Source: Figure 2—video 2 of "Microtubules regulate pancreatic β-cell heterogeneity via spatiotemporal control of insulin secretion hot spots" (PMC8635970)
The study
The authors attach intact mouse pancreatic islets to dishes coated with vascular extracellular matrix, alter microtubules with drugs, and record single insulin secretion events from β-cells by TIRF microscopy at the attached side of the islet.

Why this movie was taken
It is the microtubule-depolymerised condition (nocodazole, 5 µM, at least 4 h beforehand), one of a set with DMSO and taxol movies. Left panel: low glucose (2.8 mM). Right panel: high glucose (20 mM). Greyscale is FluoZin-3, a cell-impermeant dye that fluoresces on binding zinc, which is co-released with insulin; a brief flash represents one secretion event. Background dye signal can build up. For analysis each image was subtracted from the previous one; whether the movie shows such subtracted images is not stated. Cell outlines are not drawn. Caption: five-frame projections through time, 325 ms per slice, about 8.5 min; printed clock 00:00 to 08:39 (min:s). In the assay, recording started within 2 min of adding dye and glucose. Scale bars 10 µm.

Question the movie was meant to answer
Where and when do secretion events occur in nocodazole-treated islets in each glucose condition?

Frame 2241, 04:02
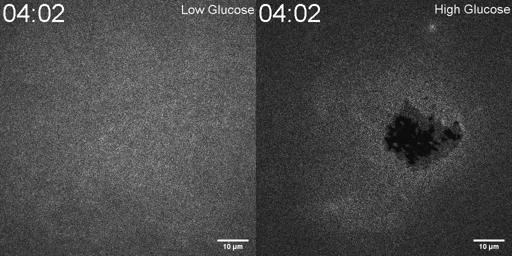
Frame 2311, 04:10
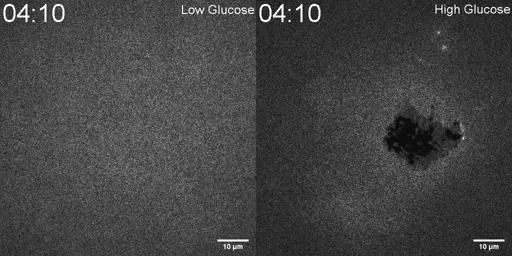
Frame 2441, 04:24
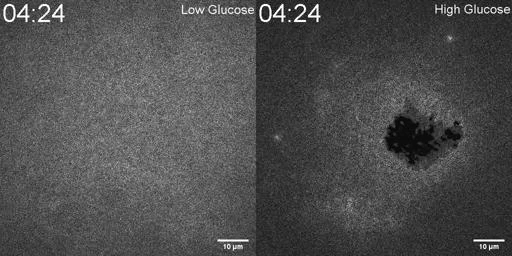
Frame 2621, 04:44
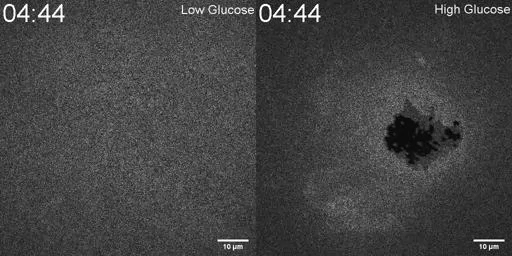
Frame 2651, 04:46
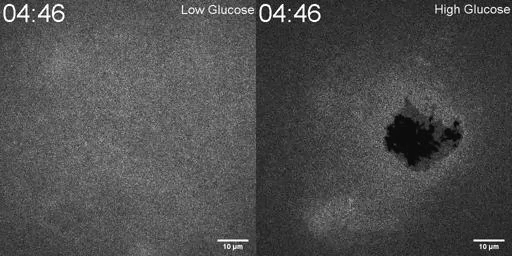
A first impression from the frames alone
The dark area stops expanding while secretion is still near its peak. Seen: the dark area grows from a speck at 01:29 to about 25 µm by roughly 03:00, then keeps nearly the same jagged outer contour to 08:39, although its black core still fills and thins. Release was counted at about 60 flashes in the 65 s after 02:57. Inference: if the contour marked zinc pooling freely, continued release should push it outward. Early arrest suggests a bounded compartment, such as one or two dye-filled cells or a sealed pocket under the islet, or a steady state between release and escape. This weighs somewhat toward the damaged-cell or confined-cleft explanation over general pooling.

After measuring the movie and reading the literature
Growing black patch is probably an overexposed camera area
The black patch that grows and then nearly stops under one nocodazole-treated islet is best explained as the area where dye glow overexposed the camera, so that subtracting successive images leaves nothing there, and its edge slows as the glow around it levels off; no cell or pocket wall is needed.

Not testable here: raw images, which would prove overexposure, and a membrane or viability stain. The cause is therefore inferred, from one nocodazole islet.

The first reader saw the dark patch grow fast, then hold its outline while secretion continued, and inferred a bounded compartment. The slowing is real but overstated. The contour rises from 198 µm² at 147 s to 318 at 199 s, reaches about 380 near 300 s, stays roughly level to 458 s, then grows to 422. Secretion is near maximal at first (99 sampled events in 65 s, against 110 just before) but falls to 33 in the last 65 s.

The patch behaves like overexposed camera pixels. The authors subtract each image from the previous one and keep the maximum of five differences. Ordinary background then shows only through its noise; a clipped pixel has none and turns black. The core sits at the floor with almost no variation. In this islet 3,501 of 3,587 patch pixels brightened before going dark, and the brightest early places darkened first (rank correlation -0.89). A large flash at 02:57 is cut off at the edge. Patches also occur in DMSO low glucose (1,976 of 1,976 pixels brightened first) and, less clearly, in taxol (93 of 136); three other panels of this set have none. So nocodazole is not required.

Does the edge follow a wall? The level just outside stays at 81-93 in all eight directions at four times, as expected of a threshold line. Light falls smoothly beyond it, and all rings out to 15 µm slow together, though the outer ones keep creeping upward. A threshold line on a glow that slows will slow too. Against this, overlap with an early-glow line is only 0.56, so local structure may matter, and the grey level is unexplained. By eye the region spans parts of several cells outlined in Fig. 2C. Why the glow slows is untested.

One consequence deserves care: after 180 s I detect 5 events in the black core (0.11 per 1000 µm² s), against 56 in the fringe (0.60) and 45 within 6 µm outside (0.22), although 43 of 163 earlier events fell on pixels that later joined the core. Events are probably hidden there, but hot spots may also have run down; I did not test the authors' counts. The paper mentions dye buildup; in what I read it does not mention clipping, nor does its script mask it. Searches found no paper describing this in this assay.

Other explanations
1. Dye-filled damaged cells: for - fixed jagged outline. Against - onset ordered by glow, near-constant rim level, patches in two other conditions; by eye on Fig. 2C the region covers parts of several outlined cells. The overlay on cell borders was not computed and no viability stain exists. About 4%.
2. Sealed pocket or cleft whose wall sets the edge: for - glow is strongest under the islet and the edge is jagged. Against - light falls off smoothly to 15 µm beyond the edge, all rings slow, area regrows after 470 s. About 6%.
3. Real absence of light or dye: against - pixels brighten before darkening, and a bright flash is cut off at the edge. About 2%. Note that a low level alone is not diagnostic: a dim corner of the KCl+glucose DMSO panel falls smoothly from 31 to 24 without a patch.
4. Steady state between release and escape, which the first reader offered: a possible reason for the glow slowing, compatible with clipping. About 40% as main cause; untested.
5. Near-clipping compressing the glow measure at 1-3 µm: likely contributes there, since that ring is at the threshold level; the 6-15 µm rings still show slowing, with slow further rise.
6. Drift: outline position is stable. A focus, TIRF-angle or laser change cannot be excluded.

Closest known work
Nearest opened: PMC8635970 (source): same background buildup and the processing that would produce the patch; it does not, in what I read, describe clipped areas. What is left is only the link between the two and the counting caution.
PMC10632159 (opened at key terms): same lab's islet-on-matrix protocol for FluoZin-3 TIRF; passages returned have nothing on saturation.
Not opened, abstract openings only: PMC3269438, clipped pixels bias microarray intensity downward, same principle in another system; PMC3561409 and PMC8443689, EMCCD noise models, background only; PMC7985533, zinc imaging of islets in vivo, no stated match.

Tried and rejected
A fixed threshold (below 45) misses the grey fringe, so a local-contrast contour was used for area. A first per-pixel onset test had late lobes with two darkening steps that blurred the pre-onset level; glow at about 90 s predicted onset weakly (-0.30), being a short noisy window. A first multi-panel version timed out and was rerun. The taxol area measure gives up to 130 µm² before any visible patch because of the islet edge. Late event counts in other movies may include patch edges and were not interpreted. A lasting glow step from the 02:57 flash could not be decided; rings fluctuate too much.

